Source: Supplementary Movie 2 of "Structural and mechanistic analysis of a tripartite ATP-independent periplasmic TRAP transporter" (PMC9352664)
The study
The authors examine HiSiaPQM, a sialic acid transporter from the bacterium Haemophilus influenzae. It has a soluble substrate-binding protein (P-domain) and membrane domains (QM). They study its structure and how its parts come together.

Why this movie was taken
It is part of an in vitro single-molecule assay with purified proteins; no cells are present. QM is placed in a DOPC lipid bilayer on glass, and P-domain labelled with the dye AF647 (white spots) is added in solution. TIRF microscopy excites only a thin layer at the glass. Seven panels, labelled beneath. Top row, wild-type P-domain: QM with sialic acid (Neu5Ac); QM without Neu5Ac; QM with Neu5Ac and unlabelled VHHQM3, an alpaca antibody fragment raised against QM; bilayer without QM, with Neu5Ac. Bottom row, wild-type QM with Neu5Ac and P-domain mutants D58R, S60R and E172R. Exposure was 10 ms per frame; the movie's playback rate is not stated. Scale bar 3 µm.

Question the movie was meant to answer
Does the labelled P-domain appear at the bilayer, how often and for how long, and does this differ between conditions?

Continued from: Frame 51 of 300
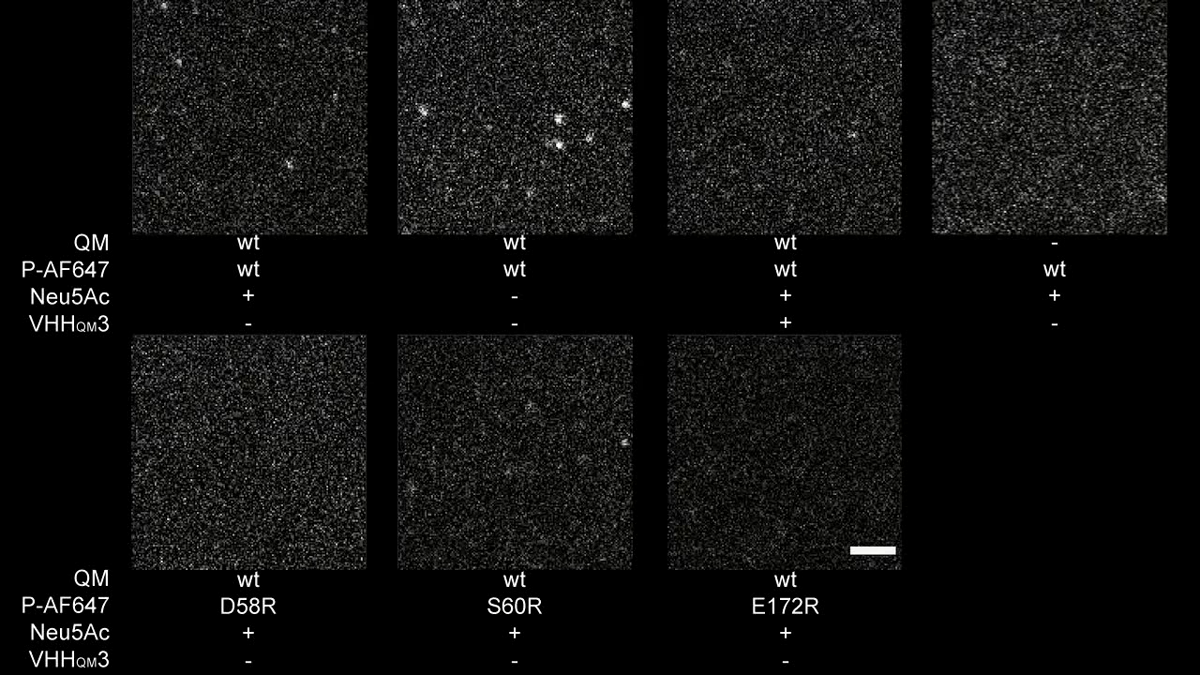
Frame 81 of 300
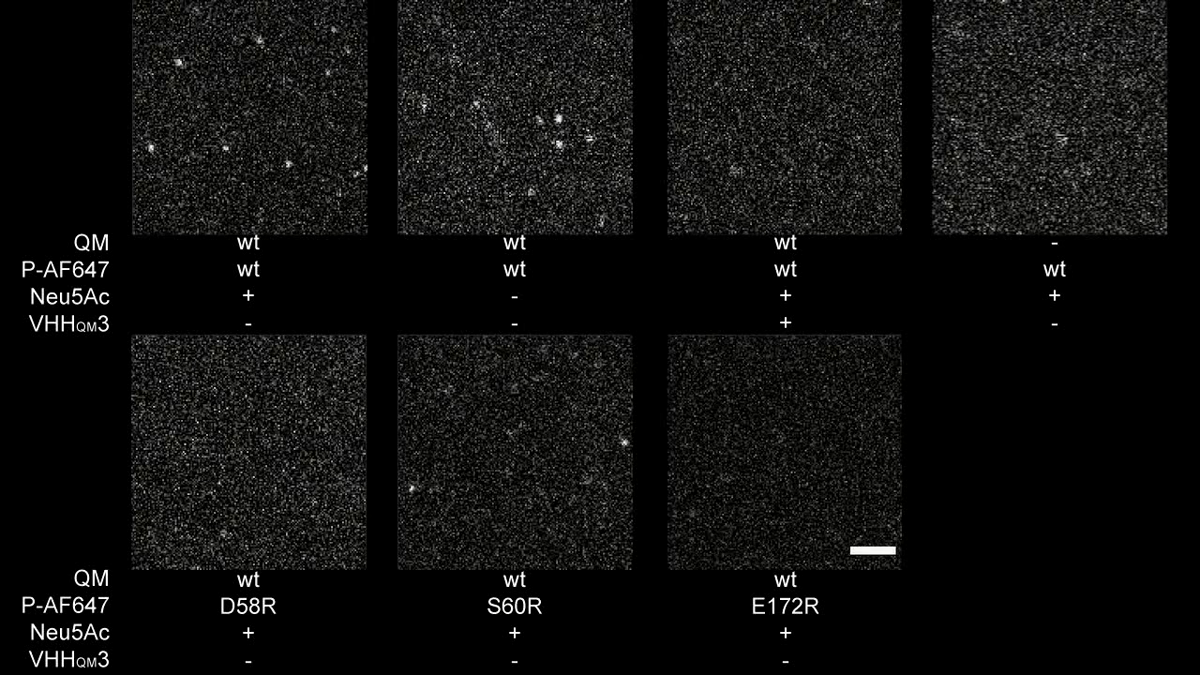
With Neu5Ac, wild-type P-domain now repopulates the QM bilayer. Only about four P-domains were clear at the start; about nine are at the end. One docks briefly near the lower edge and is gone after four exposures. Two short visitors light mid-left sites almost 2 µm apart, overlapping for an exposure, so they are two molecules rather than one moving; another nearer the centre has stayed for about nine exposures, and others reach the upper part and the right edge. Fresh P from solution probably replaces unbound or bleached molecules, so the earlier decline was not lasting, although dye recovery could add to the rise.

Without Neu5Ac, the right-edge P is lost midway, while a P left of centre appears and persists and the lower one strengthens, then dims. The bright vertical pair stays fixed, so these could be long-lived docking or stuck protein. A diffuse streak beside the left-centre P spans about 3 µm, too far for membrane diffusion in 10 ms; it is probably material passing in solution.

S60R's two opposite spots stay lit in place throughout. The broad VHHQM3 patch weakens while shifting by roughly half a micrometre, more like a loosely held or slowly moving particle than P docked on immobile QM. D58R, E172R and the QM-free bilayer show only faint patches.

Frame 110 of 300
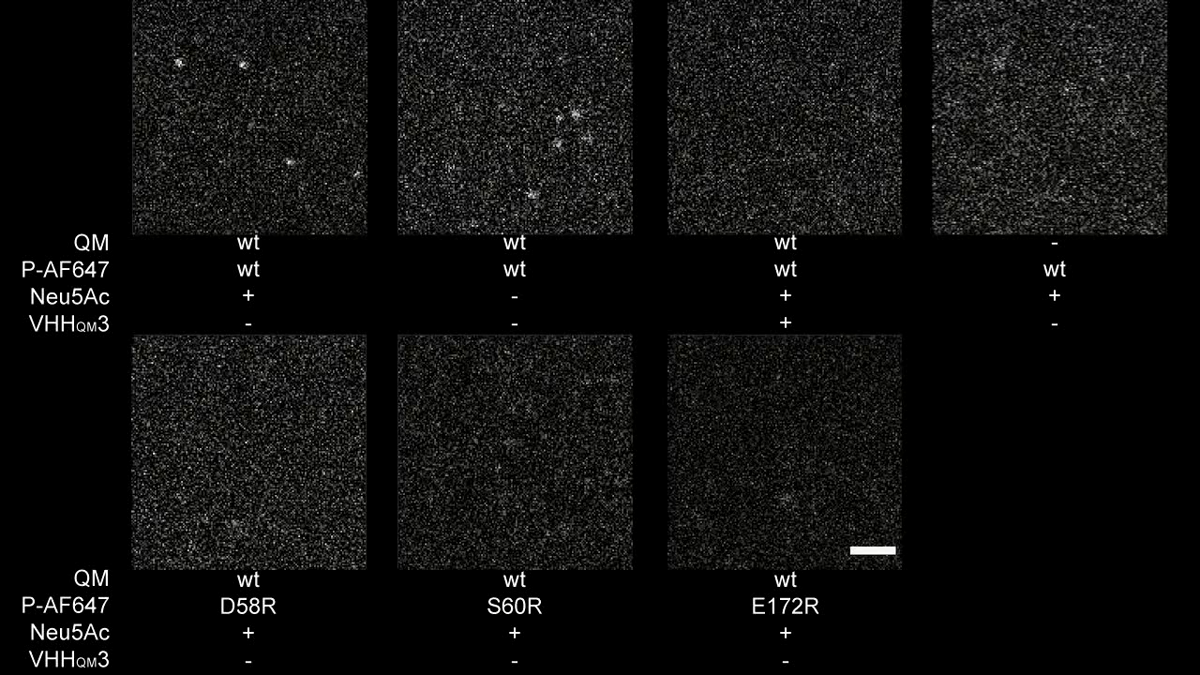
Wild-type P-domain does not sustain its return to the QM bilayer: with Neu5Ac, most newly arrived molecules leave or go dark within about five exposures, the last upper one after eleven. Short dockings would explain this, though dye switching could contribute. The upper-left and lower-right P-domains dim but keep their sites, and another P beside the lower-right one flickers in place, going dark for single exposures. One near the right edge, held since the start, is lost after about 1 s, while a new P appears in the upper half. About five remain.

Without Neu5Ac, the left-hand P-domains disappear, but the lower one persists. The upper member of the bright pair almost vanishes and recovers in place; later both fade to weak signals and an apo P appears beside the upper one. That recovery favours switching dyes on a fixed particle or cluster over unbinding and rebinding.

S60R loses its two opposite spots one after the other, leaving none clear for the first time. Each had held its site for about 1 s, so when S60R attaches it is not obviously short-lived; bleaching could have ended both. On D58R a weak, broad patch begins to recur at one site. VHHQM3, E172R and the QM-free bilayer still show only diffuse patches.

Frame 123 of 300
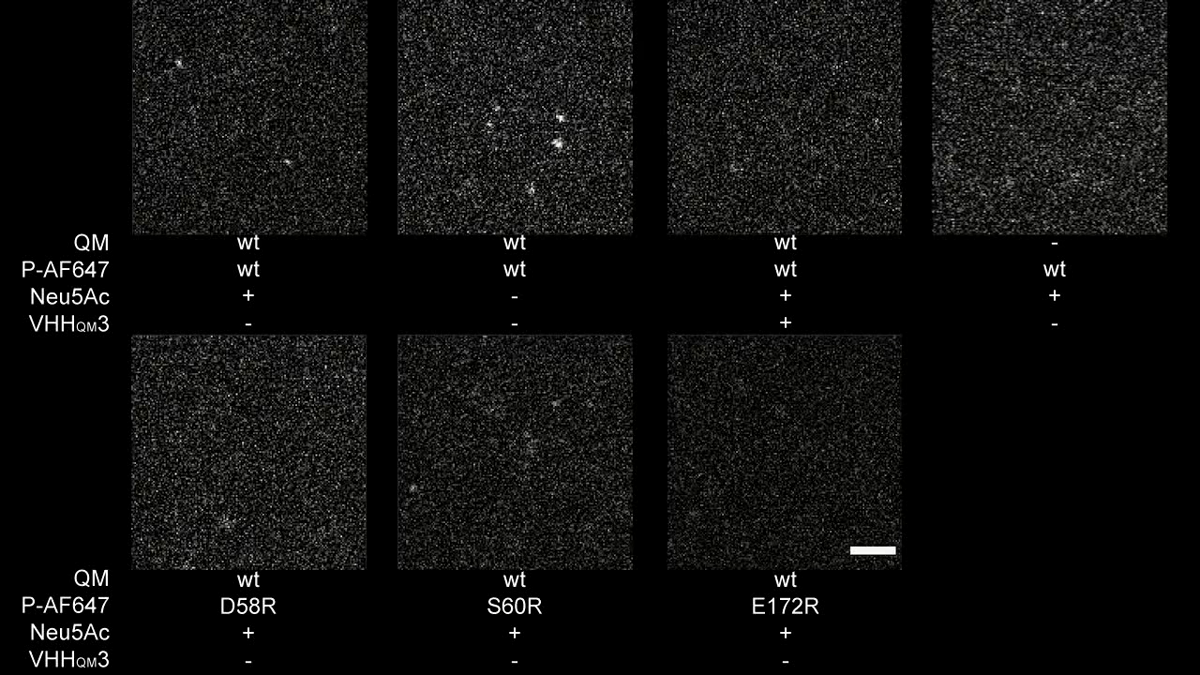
Wild-type P-domain signals go dark and return at the same sites on the QM bilayer, so at least some apparent departures are probably not unbinding. With Neu5Ac, the P recently arrived in the upper half is lost at once after six exposures, a plausible short docking. The upper-left P dims to about half for some four exposures, then recovers in place, as a fluctuating dye would.

Without Neu5Ac, the bright pair recovers as the extra apo P beside it is lost. The upper member then goes dark for several exposures and a P reappears almost exactly there, slightly displaced, while the lower stays lit. Switching on a fixed particle fits, as does a second P landing beside the first. Two apo P-domains appear left of centre and persist weakly, so association probably continues.

S60R regains its left-edge spot, which has been lit for three exposures at the same place as before after about twelve dark ones. A long AF647 dark state is simpler than a new P finding the same point, and it means a dark period of this length does not prove unbinding. D58R's weak patch recurs at one site; VHHQM3, E172R and the QM-free bilayer still show no compact spots.

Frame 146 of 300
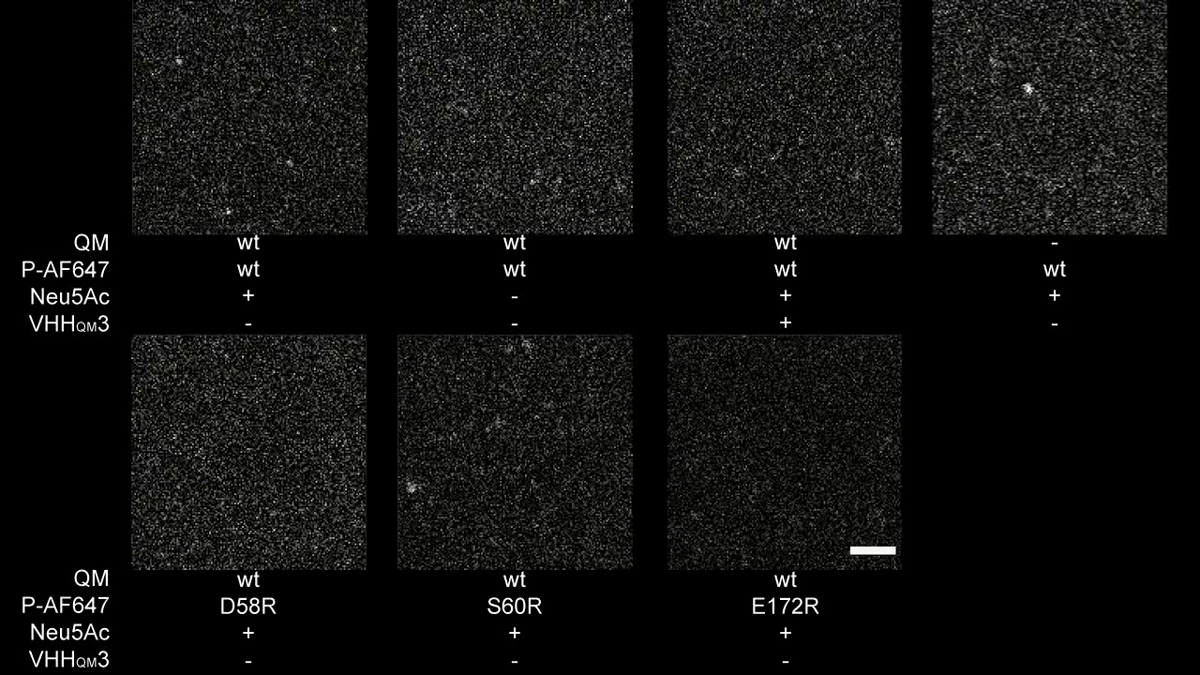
Labelled P-domain now gives a bright, compact spot on the bilayer without QM, probably a passing cluster. A similar spot lit the same place seven exposures earlier and lay about 1 µm away in the next exposure, so this material moves rather than docks. A sharp spot alone therefore cannot prove QM docking, as I first presumed; the case rests on how often spots occur, how long they last and whether they stay put, compared with this control. A weak, broad patch nearby keeps its site throughout.

With Neu5Ac, a wild-type P at the upper right, held since the start, flickers but stays, while another arrives at the lower edge and remains, though its brightness varies. The upper-left and lower-right P-domains keep their sites.

Without Neu5Ac, the long-lived bright pair goes dark, upper member first, and does not return. Bleaching or detachment of a fixed particle would fit. A mid-panel apo P docks for about six exposures and is lost, so brief association probably continues.

S60R's left-edge signal stays lit at its site with a brief dip and ends brighter, supporting a real attachment but not showing that QM holds it. D58R has only a weak, broad patch, and VHHQM3 gains one toward its right edge.

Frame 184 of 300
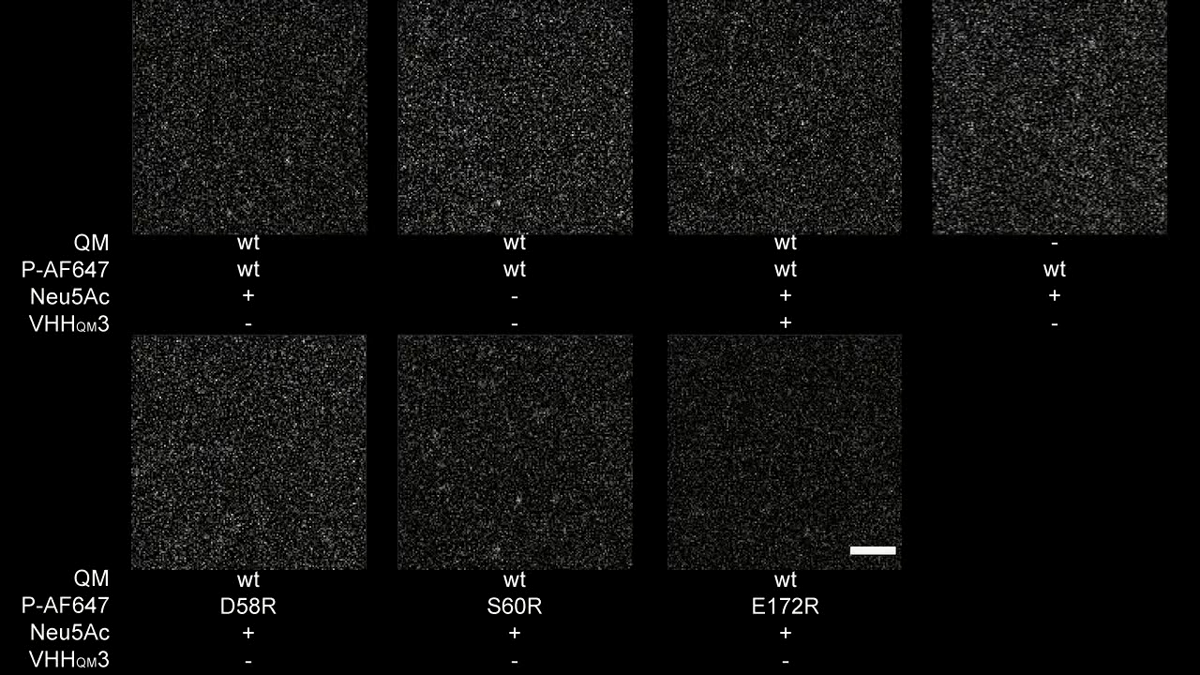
Wild-type P-domain now makes mostly short visits to the QM bilayer, and few long-held molecules remain. With Neu5Ac, the lower-right P keeps its site throughout but ends faint, and the upper-left P dims gradually to a flicker. The upper-right P is lost after about 1.5 s, the longest stay so far to end. Near the lower edge one P docks for about nine exposures, and a neighbouring site lights repeatedly. Bleaching of the original bound molecules, with fresh P still arriving, would explain this pattern.

Without Neu5Ac, two bright apo P signals appear mid-panel and one at the right edge, all brief. Another near the lower edge dims over about 20 exposures while shifting perhaps half a micrometre, compatible with slow diffusion at the membrane, though separate arrivals could look similar.

Without QM, a bright spot crosses about 6 µm in eleven exposures, far too mobile for P on the nearly immobile QM of these bilayers and probably a passing cluster. Persistence in one place therefore counts more than brightness. S60R loses its left-edge signal. D58R's weak patch now holds one site continuously, and VHHQM3 carries similar broad patches for up to half a second; these could be slow nonspecific attachment. E172R shows no compact spot.

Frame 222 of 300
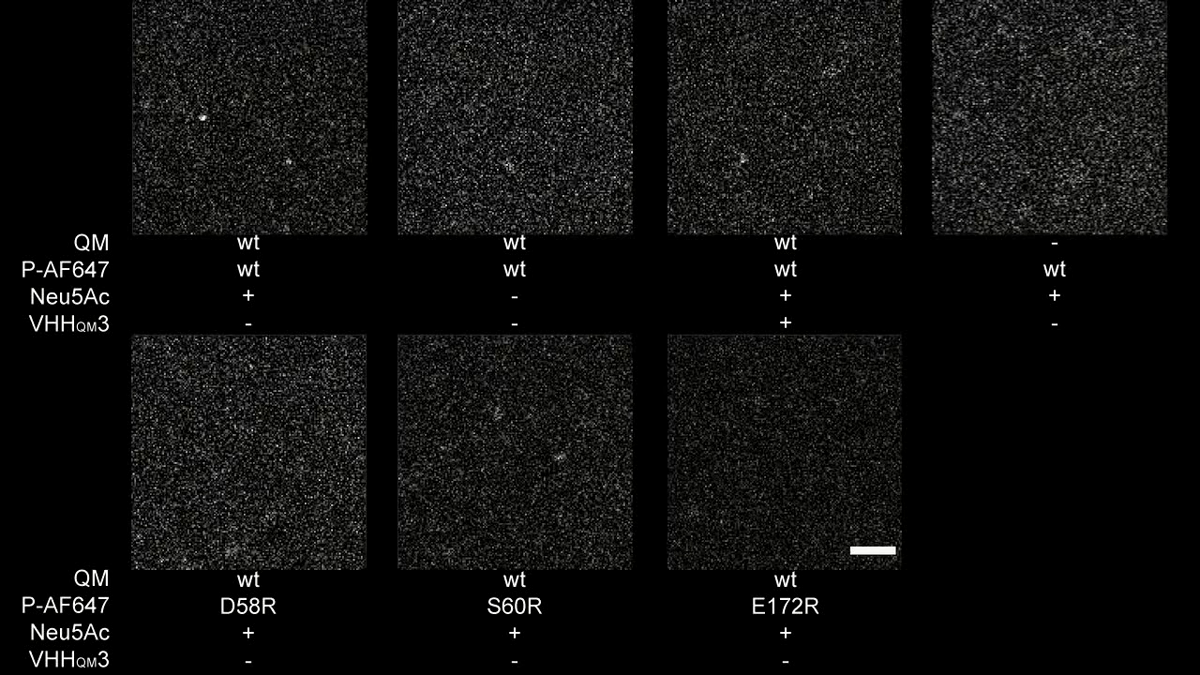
Wild-type P-domain now shows dockings at the QM bilayer that outlast the single flashes. With Neu5Ac, the lower-right P stays in place throughout, so its earlier faintness was not departure. Above it, a P appears, fluctuates and brightens at one site for about 19 exposures, then is lost. Binding followed by unbinding fits, with dye fluctuation between. Shorter stays of five or six exposures occur near the upper edge and in the upper half, and a bright newcomer is on the left at the end.

Without Neu5Ac, an apo P right of centre lights twice at one site, for seven and ten exposures, with a gap of five, by blinking or redocking. The one near the lower edge, or successive molecules, shifts stepwise inward by about 2 µm over 38 exposures. If this is one P, it belongs to a mobile minority, since most docked P and labelled QM barely move; it may ride a mobile QM or slide on lipid.

D58R now has two weak, broad spots that stay fixed, so it is not free of lasting signal, though their breadth and faintness differ from wild-type docking. With VHHQM3, a faint fixed site brightens at the end. S60R shows weak signals off centre. E172R and the QM-free bilayer show only faint or passing patches.

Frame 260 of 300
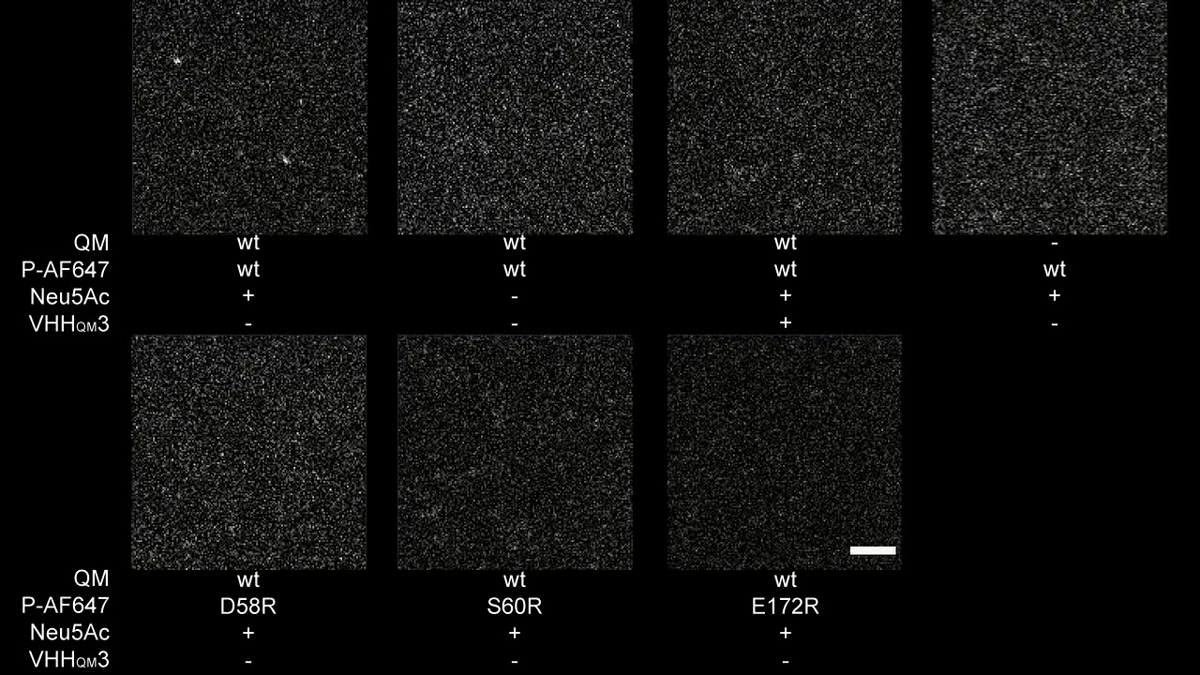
Wild-type P-domain now reaches the QM bilayer mainly in short visits. With Neu5Ac, the bright newcomer on the left is gone after two more exposures. Others then appear near the upper edge, mid-panel and right of centre, lasting about five, five and nine exposures, and one at the right edge flickers for about thirteen. At upper left, a weak signal returns at the long-used site, then roughly triples in one exposure near the end and shifts by about 0.1 µm, so a fresh P has probably docked beside it. The lower-right P disappears for five exposures, returns to its site and ends brighter. Dye blinking fits, as does repeated docking on one immobile QM. Because it stays so long while others leave, it may be pinned or stuck protein, and I would not take it as a typical docking time.

Without Neu5Ac, the mobile apo P brightens, moves on by roughly 2 µm over about 20 exposures, then is lost, leaving no clear spot.

The bilayer without QM gains a passing spot and later a very bright one that wanders within about 1 µm for ten exposures, so neither brightness nor a 100 ms stay alone identifies docking. The VHHQM3 spot fades back, and both S60R signals are lost, with only brief successors. D58R keeps its two weak, broad spots; E172R shows no compact one.

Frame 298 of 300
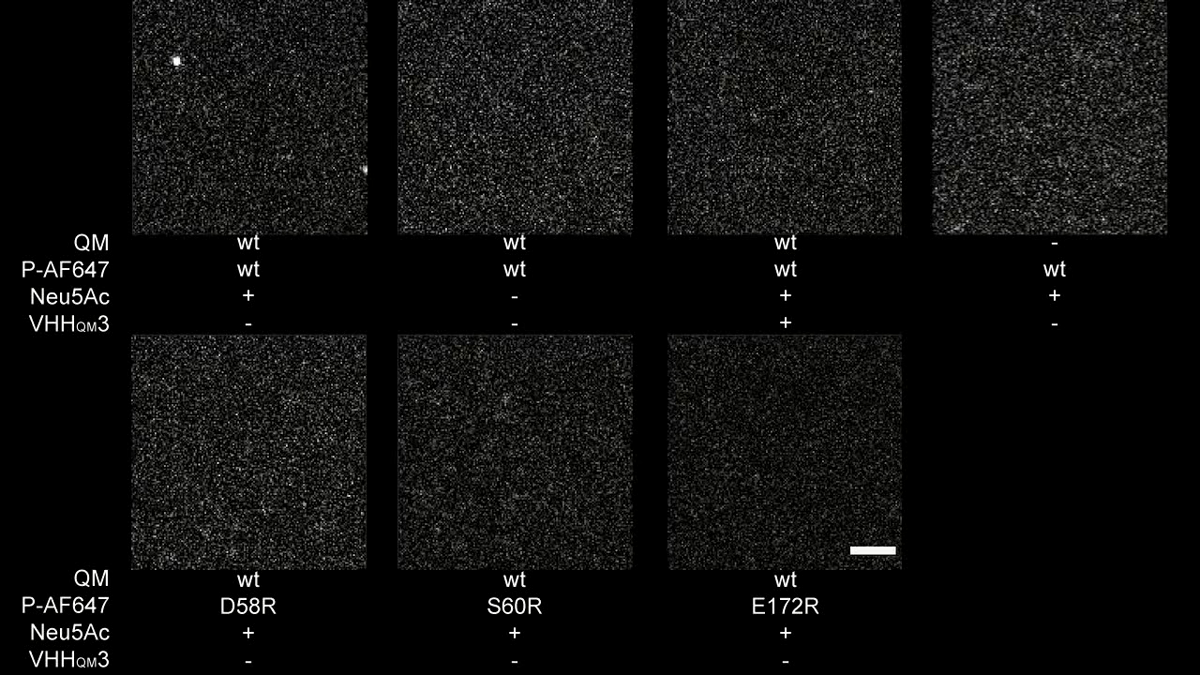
Wild-type P-domain ends with a long stay at the QM bilayer. With Neu5Ac, the upper-left P stays at its site in every exposure over 38 (about 0.4 s if no gaps), dimming, then brightening well above its starting level, with a two-exposure dip just before the end. Its signal switches between roughly full, half and a fifth, so several active dyes or a second P are likely. My last note's emphasis on short visits was too general. The right-edge P appears, goes dark and returns brighter in place, through blinking or redocking. The lower-right P fades to a weak signal, as bleaching of a stuck molecule or late unbinding would do, while a neighbour docks beside it for about ten exposures.

Without Neu5Ac, one apo P near the top stays for about ten exposures and is gone; another briefly lights the site of the former bright pair. S60R shows only diffuse, shifting patches. D58R keeps two weak, broad spots in fixed places; VHHQM3 and E172R each retain a faint fixed patch, and the QM-free bilayer shows nothing lasting here.

Over the movie, lasting compact spots favour wild-type P with accessible QM, and apo P can apparently associate too. Bleaching probably depleted the starting population, so single fields cannot settle Neu5Ac's effect or true dwell times.

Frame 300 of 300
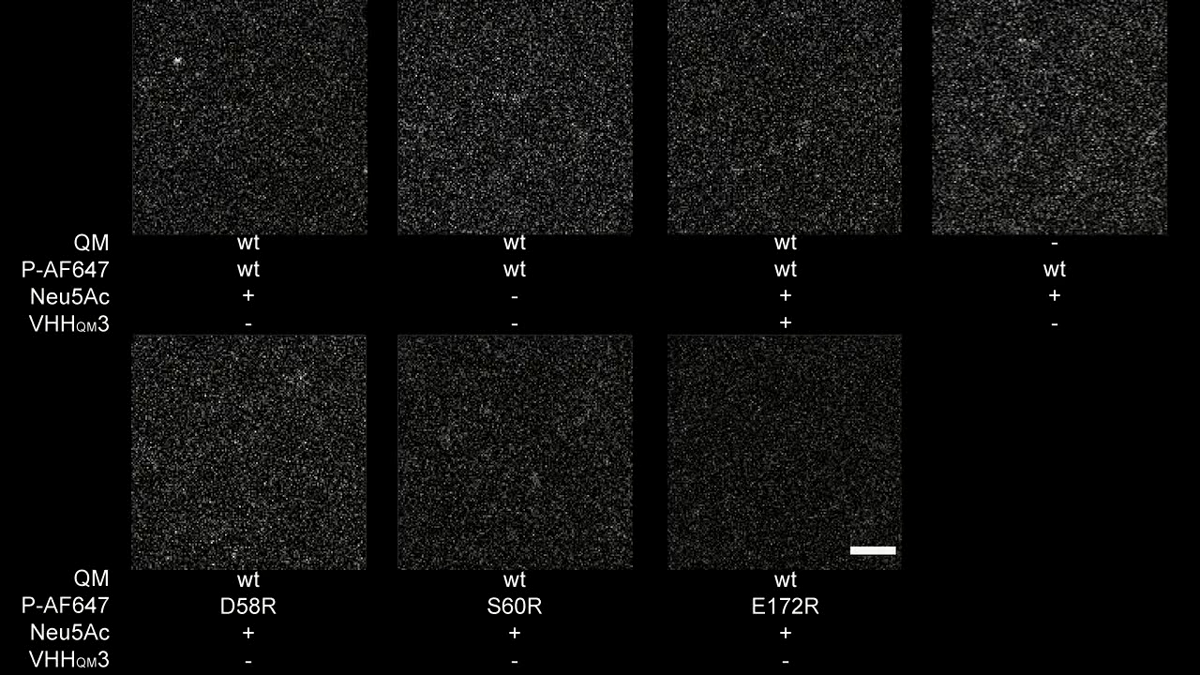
Wild-type P-domain probably stays docked at the upper-left site with Neu5Ac while its dyes flicker. Its signal falls within one exposure to about a third of its bright level, then recovers slightly at the same place. It does not go dark, so part of the emission has been lost: one of several active dyes or P-domains switching off fits better than a single P unbinding and rebinding within about 20 ms, although one dye blinking within an exposure could also do this. The right-edge P dims in the same exposure and stays faint; with only two molecules, this could be chance or a shared optical fluctuation. The weak lower-right P goes dark at last, through bleaching or unbinding.

Without Neu5Ac, no apo P is clearly docked. D58R gains a diffuse patch in the last exposures beside its two weak fixed spots, and S60R's haze shifts position, more like P passing near the bilayer than stable docking. VHHQM3, E172R and the QM-free bilayer show no compact spots, so the overall comparison is unchanged.

